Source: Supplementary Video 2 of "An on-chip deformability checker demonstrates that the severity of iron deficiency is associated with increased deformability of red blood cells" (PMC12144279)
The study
The authors push washed human red blood cells (RBCs) through a microfluidic chip with narrow gaps that model capillaries, and compare participants with and without iron deficiency and anaemia, using cell shape and transit velocity.

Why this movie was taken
It shows RBCs flowing in the chip. It is probably the example from the iron-deficiency anaemia group, but the journal corrected swapped labels on the two videos and no frame names the donor, so this is unsure. High-speed microscope view, greyscale, no fluorescent marker. The larger round or oval objects are RBCs; the small dots are mostly 2 µm beads added to estimate flow rate. The horizontal channel is 200 µm wide and 3.5 µm deep. The central parallel bars are obstacles 50 µm long and 5 µm wide; gaps between them are 3.10, 3.65, 4.20, 4.20, 3.65 and 3.10 µm from top to bottom. The printed "3. 78" is not explained. Experiments were done at 26 °C. Frame rate is not stated; 385 frames.

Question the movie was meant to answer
What shape and orientation do RBCs have before, at and inside the gaps, and how do they move there compared with beads and cells outside?

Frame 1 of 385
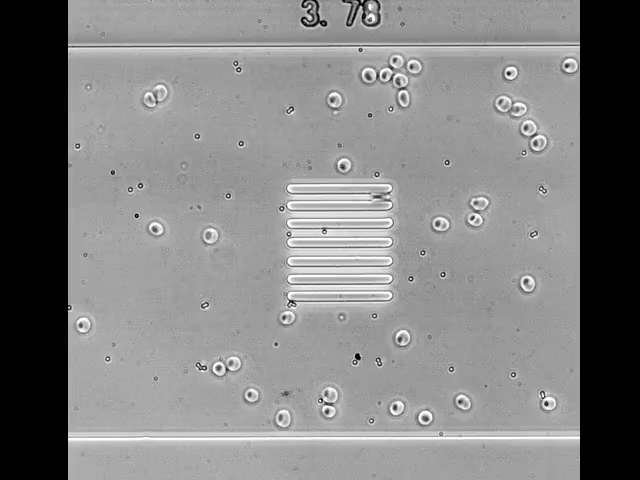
These are washed human red blood cells, each a membrane bag of haemoglobin solution without a nucleus. The lipid bilayer is tethered to a spectrin-actin network. A normal discocyte has more membrane than its volume needs, so it can bend and elongate at nearly constant area, as it does in capillaries. Iron deficiency limits haemoglobin synthesis and, from other work, tends to produce smaller, paler cells with altered deformability (one shear-chamber study found them less deformable, PMC6220416); this donor's status is uncertain.

The channel, 3.5 µm deep, should hold the discs roughly flat, and most cells do present a round or slightly oval face, about 6 to 7.5 µm across against the 50 µm bars. The off-centre dark patch in many is probably the dimple, perhaps in a bowl-shaped cell, though phase optics could skew it. Every gap is narrower than these faces, so entry would require folding or elongation, limited by spare surface, membrane stiffness and internal viscosity. The 2 µm beads need no deformation and report flow.

One red cell is already squeezed in the uppermost 3.10 µm gap: a body about 10 µm long with dark streaks and a bright, rounded nose level with the bar ends. A bead sits inside one of the 4.20 µm gaps, with another at its mouth. Several cells touch in pairs or short chains, possibly by weak adhesion or crowding. Flow direction cannot yet be read.

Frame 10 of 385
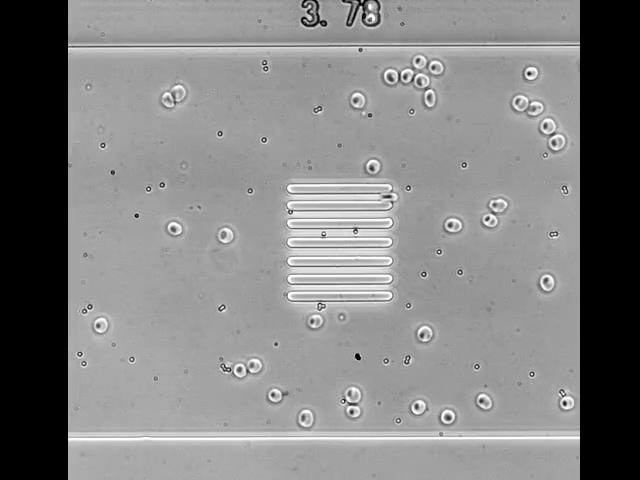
The deformed red cell is now leaving the narrowest gap, the uppermost 3.10 µm one. Its rounded front emerges past the bar ends while its rear stays confined. Its elongated outline, roughly 9 µm long, fits a cell folded or squeezed to gap width. The flow runs left to right.

This cell advances only about 4 µm, while beads in a 4.20 µm gap travel about 14 and 16 µm. Drag in the thin lubricating film or wall contact probably slows it, but the narrower gap should also carry slower fluid, so the difference is not purely cell stiffness.

Outside, undeformed cells often travel slightly less far than nearby beads, perhaps because the shallow ceiling and floor drag on their broad faces, although individual beads differ widely. Cells directly upstream and downstream of the array move slowest, as its resistance diverts flow around it; those passing its flanks speed up. Touching cells travel together without separating.

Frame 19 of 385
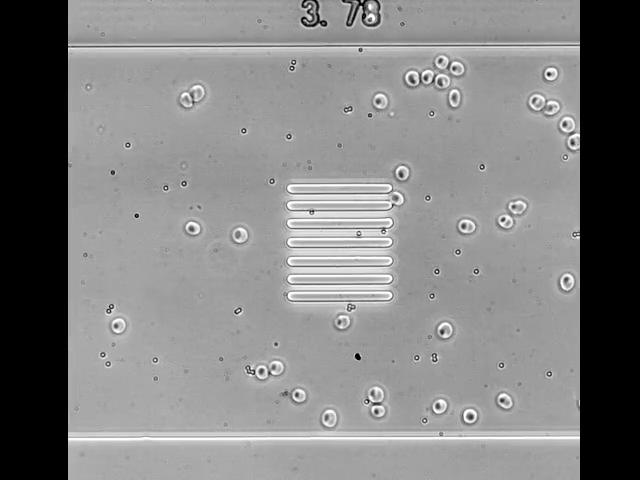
The red cell is regaining a broad shape as it leaves the narrowest gap, so squeezing to about 3 µm has not fixed its form. Its front swells first, while its rear is still held between the bars; by now nearly the whole cell is out, compact and slightly tilted, with its trailing edge beside a bar end. This front-to-back recovery probably comes from elastic energy stored in the bent membrane and sheared spectrin network, slowed by membrane and haemoglobin viscosity. Without a frame rate, the recovery time cannot be compared with published values.

The cell still advances only about 4 µm, perhaps slowed by contact with the bar or by the slow wake. Beads already inside a 4.20 µm gap cover about 13–17 µm. One in a 3.65 µm gap covers about 10 µm, but it has only just entered and is still picking up speed, so it does not yet show that gap width slows the flow. Upstream, the cell nearest the array travels less far than the one behind it, so it meets the bars slowly and still undeformed.

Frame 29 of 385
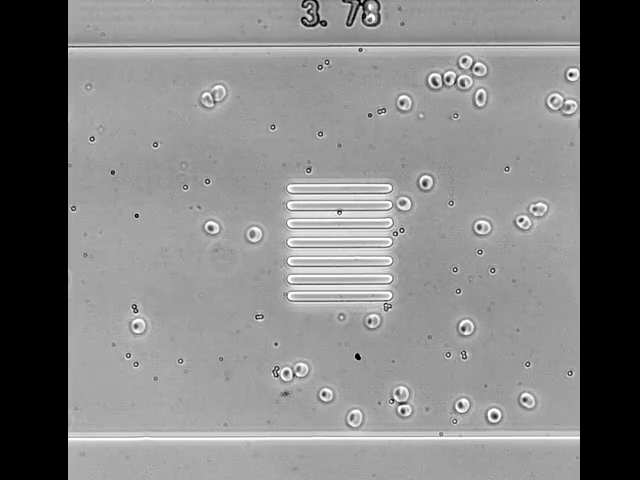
The red cell from the narrowest gap is now free of the bars and has regained a nearly round face about 6.5–7 µm wide, with an off-centre dark patch like its neighbours'. At this resolution its squeezing therefore looks elastic and reversible, as expected of an intact spectrin network.

Although free, it still advances only about 3–4 µm while drifting toward the array's midline. This favours the slow wake over bar contact as the main brake. Beads support that: one in a 4.20 µm gap covers about 17 µm, but another slows to roughly half speed on leaving, and the first almost catches it. The cell that passed along the flank moves about 11 µm and also turns inward, following flow that closes behind the array.

Upstream, the leading cell, roughly in line with a 4.20 µm gap, advances about 7 µm against 9 µm for its follower, and remains round. It has not reached the bars, so approach flow alone does not visibly deform it.

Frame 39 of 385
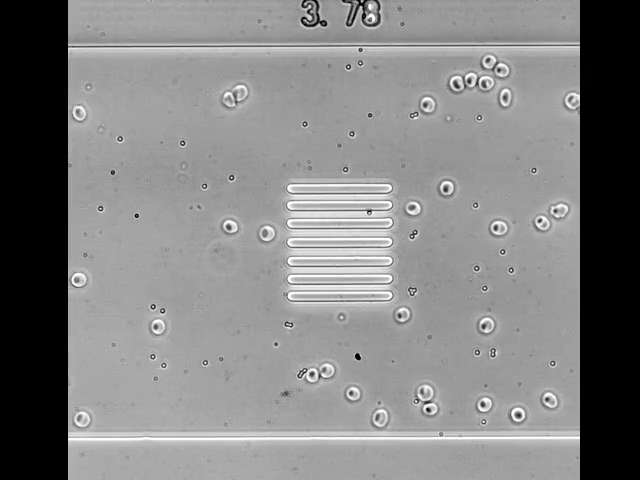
The leading red cell is still being carried toward a 4.20 µm gap without reshaping. It covers about 6 µm while its follower covers 9 µm, so they draw together as both slow. The leader keeps a round face about 7 µm wide, its front still some 6 µm short of the bars, which again suggests that confinement rather than approach flow will impose the squeeze.

The recovered cell stays rounded and quickens slightly to 4–5 µm, drifting inward. On the opposite flank, a round cell advances about 14 µm and also turns inward, with a bead cluster curving in beside it, so the wake closes from both sides.

The bead in the 3.65 µm gap, now at a steady pace, covers about 14 µm, within the range of the 4.20 µm beads, so a half-micrometre difference in width has no clear effect on bead speed here. Beads behind the array manage only 6–8 µm and now touch, probably because fluid slows where the bars stop narrowing its path. A squeezed cell should therefore be compared with beads inside gaps.

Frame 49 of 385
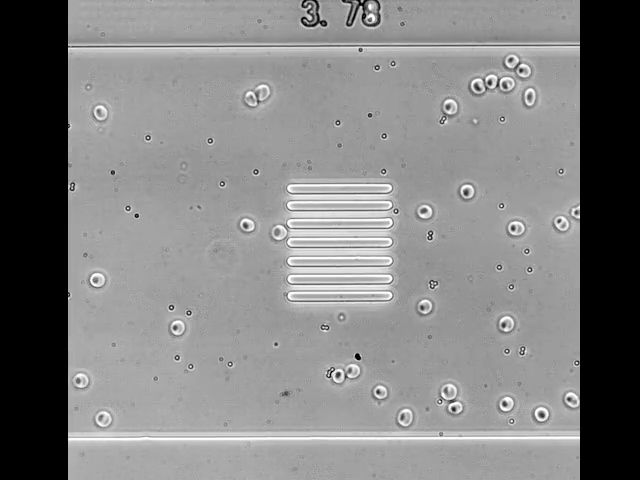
The leading red cell has reached the mouth of a 4.20 µm gap, where the bars can begin to force it to bend. It advances about 5–6 µm at a nearly steady pace, drifting slightly onto the gap's axis, and its front now meets the bar ends. Its face is still broad, about 1.7 times the gap width, with no clear elongation or nose. Passage will therefore need folding or stretching, drawing on spare membrane and resisted by bending and spectrin shear stiffness. It has not visibly stalled.

Its undeformed follower covers about 8 µm and closes in. It lines up more with a bar end than a gap, so flow or contact may have to steer it.

Downstream, the recovered cell quickens to about 6 µm, while the inward-turning flank cell slows from about 14 to 11 µm. A bead leaving a 3.65 µm gap also slows. Cells and beads thus share the wake's speed changes, which supports fluid flow, rather than lingering deformation, as their main cause.

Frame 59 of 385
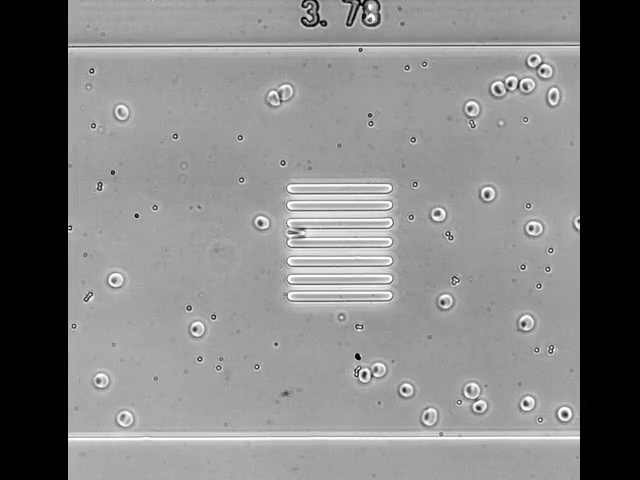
The leading red cell enters the 4.20 µm gap, folding or squeezing to little more than half its former width. Dark marks appear where it meets both bar tips; its front narrows between them while the rear stays rounded outside, and about 10 frames after contact the whole cell fits inside. It is about 9 µm long, against a face about 7.3 µm across before entry. Stretching that face flat at constant area would give roughly 10 µm, so length alone cannot separate in-plane elongation from folding or filling more of the channel depth. Paired dark streaks, diverging in places, fit folded edges, though bar-edge optics could contribute, so the fold is an inference.

The cell moves about 8–9 µm, up from 6, without a visible stall. Faster fluid in the gap probably outweighs the cell's resistance to bending, yet it remains slower than the 14–17 µm covered earlier by beads in the 4.20 µm gaps, consistent with lubrication drag and the work of entry.

The round follower slows to about 7 µm and drifts more squarely onto a bar end.

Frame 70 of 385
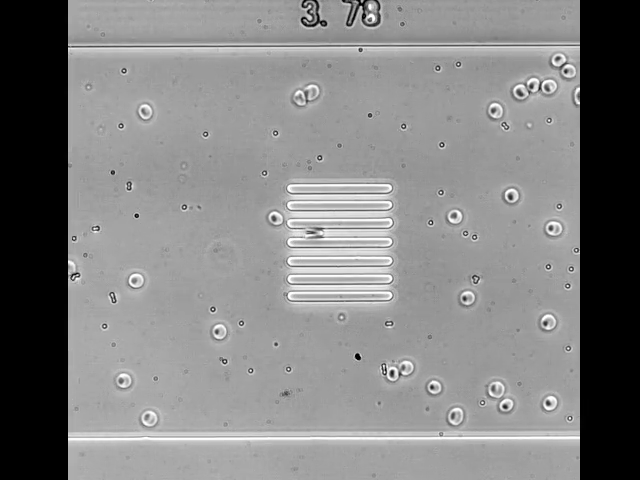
The squeezed red cell is gliding along the 4.20 µm gap in a nearly constant shape, so most of its deformation took place at entry. It stays about 9 µm long and covers another 9 µm, with no clear acceleration or stall. Once deformed, it probably needs little further reshaping, and drag in the thin fluid films beside the bars, floor and ceiling sets its pace. Its paired dark streaks travel with it, so they belong to the cell, which supports folded membrane edges over fixed bar-edge optics. No bead shares a gap with it now, so its lag behind the fluid cannot be measured afresh.

The follower advances about 6–7 µm but drifts about 2 µm outward, away from the bar end and toward the neighbouring 3.65 µm gap. It turns before clear contact, so flow is probably steering it. The leader also edged outward as it came in, so diversion around the array may be enough, although the cell occupying the wider gap could add to it. The follower keeps a broad, slightly oval face.

Downstream, the recovered cell quickens to about 8 µm and stays round.

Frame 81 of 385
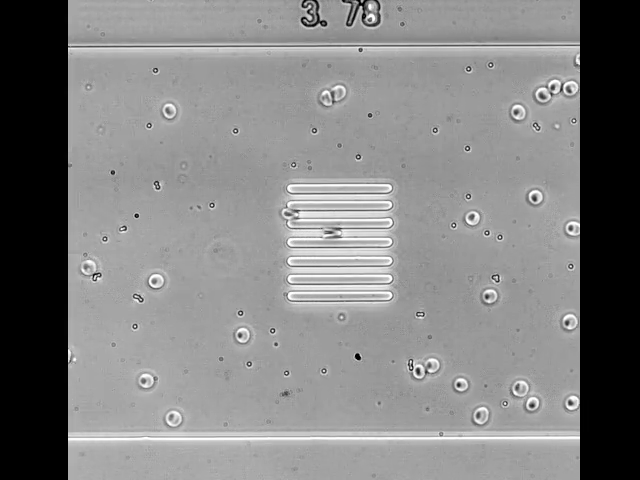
The follower is now folding into the narrower 3.65 µm gap beside the already squeezed cell, so two red cells are confined at once. Its front tapers first between the bar ends, and the rear, still rounded, is being pulled in last, repeating the earlier front-to-rear order. It enters obliquely, brushing the rounded end of the bar it first lined up with, where a dark contact mark appears, so contact now adds to steering by flow. Dark streaks have appeared, again suggesting that the membrane folds over rather than simply stretching. It covers about 6–7 µm, much as before, with no visible stall, so spare membrane and a flexible spectrin network seem sufficient here too.

The first confined cell glides another 8–9 µm unchanged, roughly half the distance earlier beads covered in such gaps. Outside, unfolded cells away from the array cover about 11–12.5 µm and most beads near them about 13–18 µm, but the slowest beads match the cells. Shallow-channel drag probably slows broad faces somewhat, while confinement by the bars probably adds more.

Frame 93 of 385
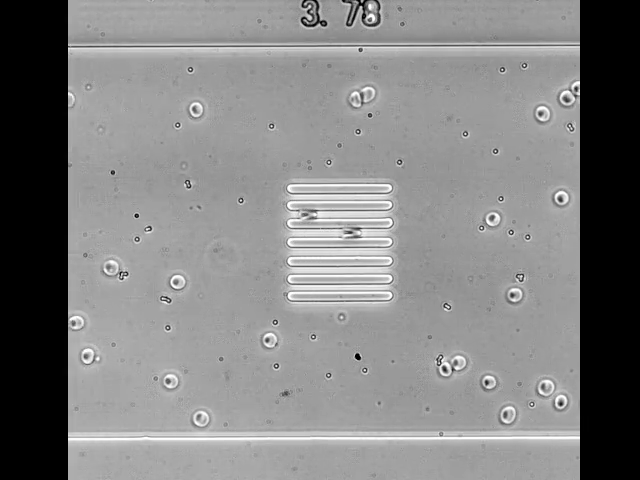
The follower has finished folding into the 3.65 µm gap and now glides along it. Its rounded rear is drawn in early in the interval, and the cell straightens onto the gap's axis, becoming a compact body about 9 µm long with no sign of a stall. Two neighbouring red cells are now fully confined and look alike, each with paired dark streaks toward the rear and a brighter, rounded front. That asymmetry could mean folded edges trailing behind a smooth leading bend, but bar-edge optics prevent certainty.

Both cover about 8.5–9 µm and keep nearly the same spacing. The half-micrometre difference in gap width therefore has little visible effect on this pair, although cell size and local fluid speed may offset it. Neither gap carries a bead to separate these causes.

The recovered cell downstream covers about 9.5 µm, so confined cells now move almost as fast as a free cell in the wake. Nearby beads cover 11–15 µm, so even this fully rounded cell still lags behind the fluid.

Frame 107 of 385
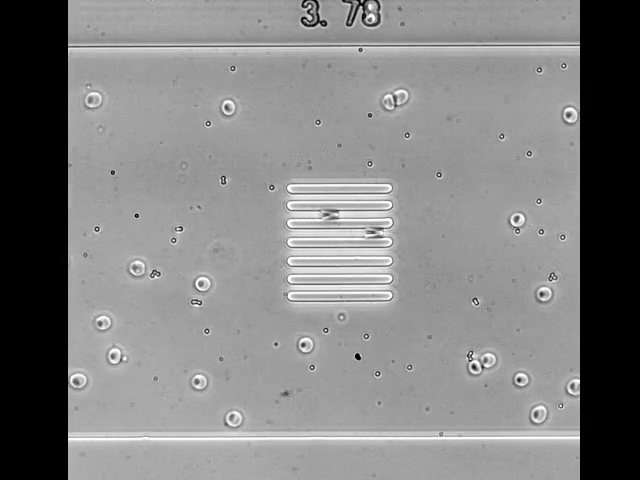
The two folded red cells hold their squeezed form and glide side by side, so sustained confinement neither stops them nor visibly reshapes them further. Each covers about 11 µm, their spacing barely changes, and the leader's nose is within about 5 µm of the gap exit. A steady balance between driving pressure and film drag probably sets this pace, with membrane and cytoskeleton held in a bent state.

The note intervals have been lengthening, so raw distances exaggerate acceleration: per frame, the leader stays near 0.8 µm, much as before. The recovered cell has genuinely quickened, to about 0.9 µm per frame. It remains round, yet a bead that started behind draws level with it, showing again that even undeformed cells lag the fluid.

Upstream, a bead veers outward toward the array's edge, direct evidence that its resistance diverts flow. Two further round cells approach at about 13 µm, against 16–18 µm for cells passing the flanks.

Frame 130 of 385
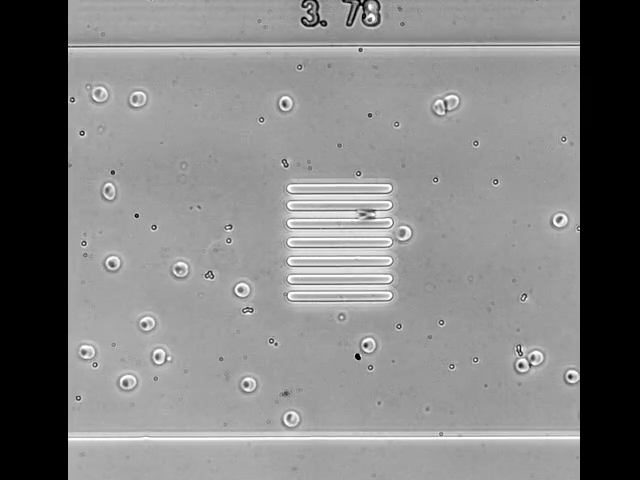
The leading red cell has left the 4.20 µm gap and reopened into a round face about 7 µm wide with an off-centre dark patch, so a second cell reverses its squeeze. Its front broadens as it clears the bar ends, while its rear is still held; within another 4–7 frames it is round. Energy stored in the bent membrane and spectrin network probably drives this, against internal and membrane viscosity.

It travels about 0.75 µm per frame until it is out, then about 0.4. It therefore slows while relaxing, and the fluid losing speed beyond the bars probably explains this better than deformation. Its neighbour, still folded in the 3.65 µm gap, keeps about 0.75 and nearly draws level, unchanged in outline.

Upstream, a round cell that was in line with the outermost 3.10 µm gap drifts about 3 µm outward, off that line and toward the outer bar, and a nearby bead cluster shifts the same way while outpacing it. Diverted flow thus steers cells as well as beads, without visibly deforming them.

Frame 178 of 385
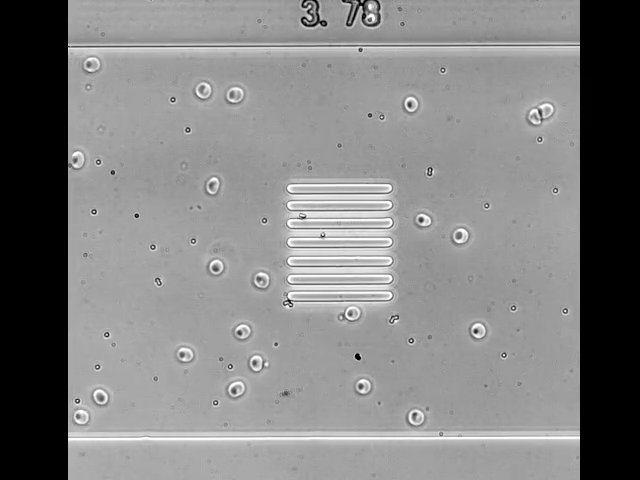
The second folded cell leaves the 3.65 µm gap and returns almost to the oval it had before entry. Its nose swells past the bar ends while the rear is still held, and it is clear about 10 frames later. Just after release its length-to-width ratio is about 1.33, against 1.22 upstream and 1.02–1.07 for the first cell before and after its gap. It keeps the same pear-like outline, with the narrow end pointing the same way as before. The oval is therefore mainly this cell's own shape or tilt, with at most a small residual stretch. It slows from about 0.75 to 0.45 µm per frame on leaving, matching the first cell's loss of speed in the wake.

The round cell drifting outward skirts the end of the outer bar without folding, then accelerates along the flank from about 0.8 to 1.4 µm per frame, so diverted flow lets it avoid the energetic cost of squeezing.

A bead now crosses a 4.20 µm gap at about 1.4 µm per frame, and a bead pair enters the 3.65 µm gap at about 1.1. Both outpace the folded cells' 0.75, although those cells may have slowed the fluid in their own gaps.

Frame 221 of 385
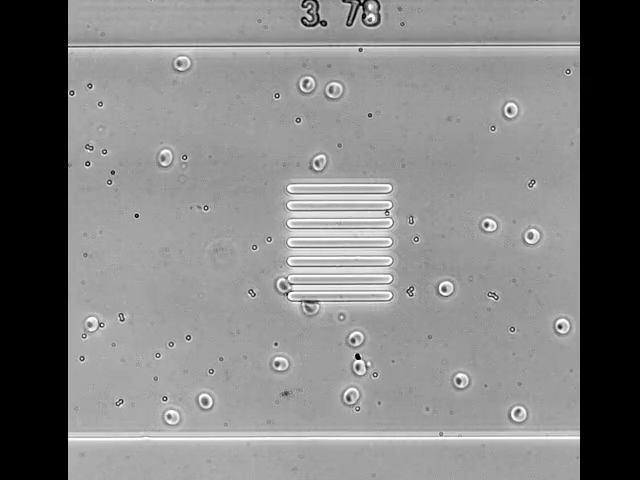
A red cell carried onto the end of the outermost bar nearly stops there, then avoids folding into a gap by slipping around it, while its follower reaches the adjoining 3.10 µm gap. The first slows from about 0.6 to 0.15 µm per frame for some 10 frames, its front notched by the bar's tip, before it slides outward and speeds up to about 0.9 beside the bar. There its near side is flattened into a D shape with a dark streak, which suggests contact with local bending, though tilt or bar-edge optics could contribute. Hanging up on an obstacle thus holds this cell up more than entering a gap has held any so far.

The follower starts in line with a 3.65 µm gap but drifts about 9 µm outward while no cell occupies any gap ahead of it, so the array's resistance alone can shift a cell to a narrower gap. It slows from about 0.9 to 0.4, its front now touching the bar tips and beginning to bend. Another cell, on the opposite side, is swept about 11 µm outward and accelerates to about 1.5.

Beads cross the 3.65 µm gap, recently vacated by the second folded cell, at 1.3–1.6 µm per frame, against its 0.75. Gap width alone therefore cannot explain that cell's lag, favouring drag from its squeezed body. That cell remains oval downstream, its ratio easing to about 1.27.

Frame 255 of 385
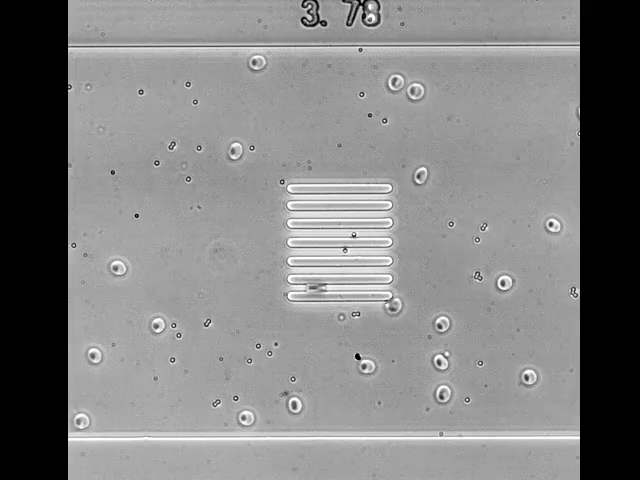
The red cell at the narrowest, 3.10 µm gap folds and enters without a visible stall, but slowly. Its front narrows first, a rounded rear remains outside, and by about frame 235, some 18 frames after first touching the bars, it is enclosed; the two cells in wider gaps needed about 10–12. It then glides as a stable body 9–10 µm long, its dark centre and edge streaks fitting folded membrane. Spare surface and a flexible spectrin network thus suffice even here.

It travels at about 0.45 µm per frame, against 0.75 for the cells in wider gaps and close to the first cell seen leaving a 3.10 µm gap. The longer entry largely matches this slower pace. Tighter confinement probably adds film drag, but slower local fluid may contribute, and the beads in view, at 1.5–1.8 µm per frame, are in 4.20 µm gaps.

The cell skirting the outer bar stays flattened against it, with its dark streak travelling along, so contact or tilt is more likely than a fixed optical edge. It still moves at about 1.2 and rounds up at the bar's end.

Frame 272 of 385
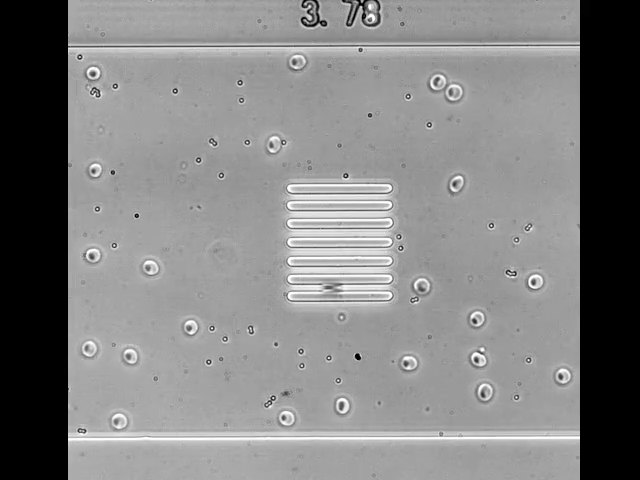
The red cell in the 3.10 µm gap holds its folded shape and keeps gliding, so once entry is complete even this tight gap seems to demand little further reshaping. It stays 9–10 µm long and covers about 8 µm, near 0.45 µm per frame with no stall. Its streak pattern, a dark core behind marks that diverge toward the bright nose, travels with it essentially unchanged, as expected of a fixed fold carried along rather than a membrane that is still rearranging.

The cell that slid around the outer bar loses its flattened edge within a few frames of clearing the tip and becomes round, so its distortion was also reversible. It curves inward and slows from about 1.3 to 0.75 µm per frame as flow closes behind the array.

Two beads in separate 4.20 µm gaps move at about 1.5 and 1.8 µm per frame before both slow at the exit, and an oval cell beyond the opposite flank, at about 1.05, catches a bead moving at only about 0.85. A bead's position across or within the channel depth probably sets such differences, so single beads are limited references for cells.

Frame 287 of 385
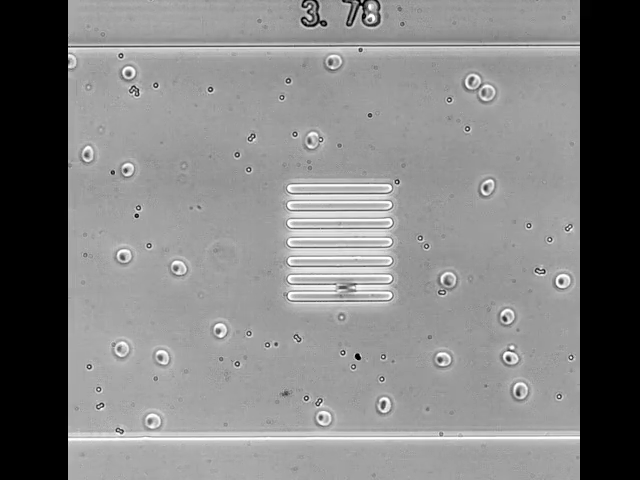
The red cell in the 3.10 µm gap keeps gliding as a folded body 9–10 µm long, at roughly 0.45 µm per frame. It moved at that pace soon after entry, so over some 50 frames it shows neither progressive stiffening nor creeping elongation. Its streak pattern persists as it moves, which favours a stable fold in the membrane. Tight films beside the bars probably still set its speed, but no bead shares its gap to test this.

Beside the opposite flank, the unconfined oval cell covers about 18 µm, and the slower bead it has caught now keeps its place at the cell's leading edge, while a separate bead behind covers about 23 µm and closes in. The caught bead is probably adherent or pushed along by the cell's local flow, so it no longer reports free fluid speed.

Beads leaving the 4.20 µm gaps now slow to about 0.7–0.8 µm per frame, close to the round cell in the wake. Upstream, another undeformed cell approaches in line with a 3.65 µm gap.

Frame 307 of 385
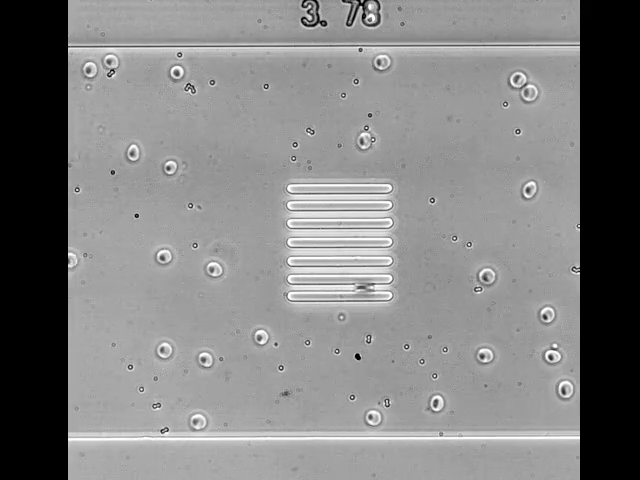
The red cell in the 3.10 µm gap keeps its fold over another 9 µm and brings its front to within about 9 µm of the exit. Its pace, about 0.45 µm per frame, its length, 9–10 µm, and its streak pattern are unchanged. Driving pressure therefore still seems balanced by film drag, with no sign of gradual stiffening or early recovery.

Alongside the array, the free oval cell travels at about 1.25 µm per frame with the caught bead still at its leading edge. The separate bead, at about 1.7, catches up and slides along its outer side, now level with it, without sticking. One bead slower than the cell and one faster show that bead speed depends on where a bead lies in the flow, although faster beads are the more common.

Upstream, the cell aimed at a 3.65 µm gap stays round about 30 µm away, at 0.85–0.9 µm per frame, while a neighbour outside the array's path drifts about 3 µm further outward.

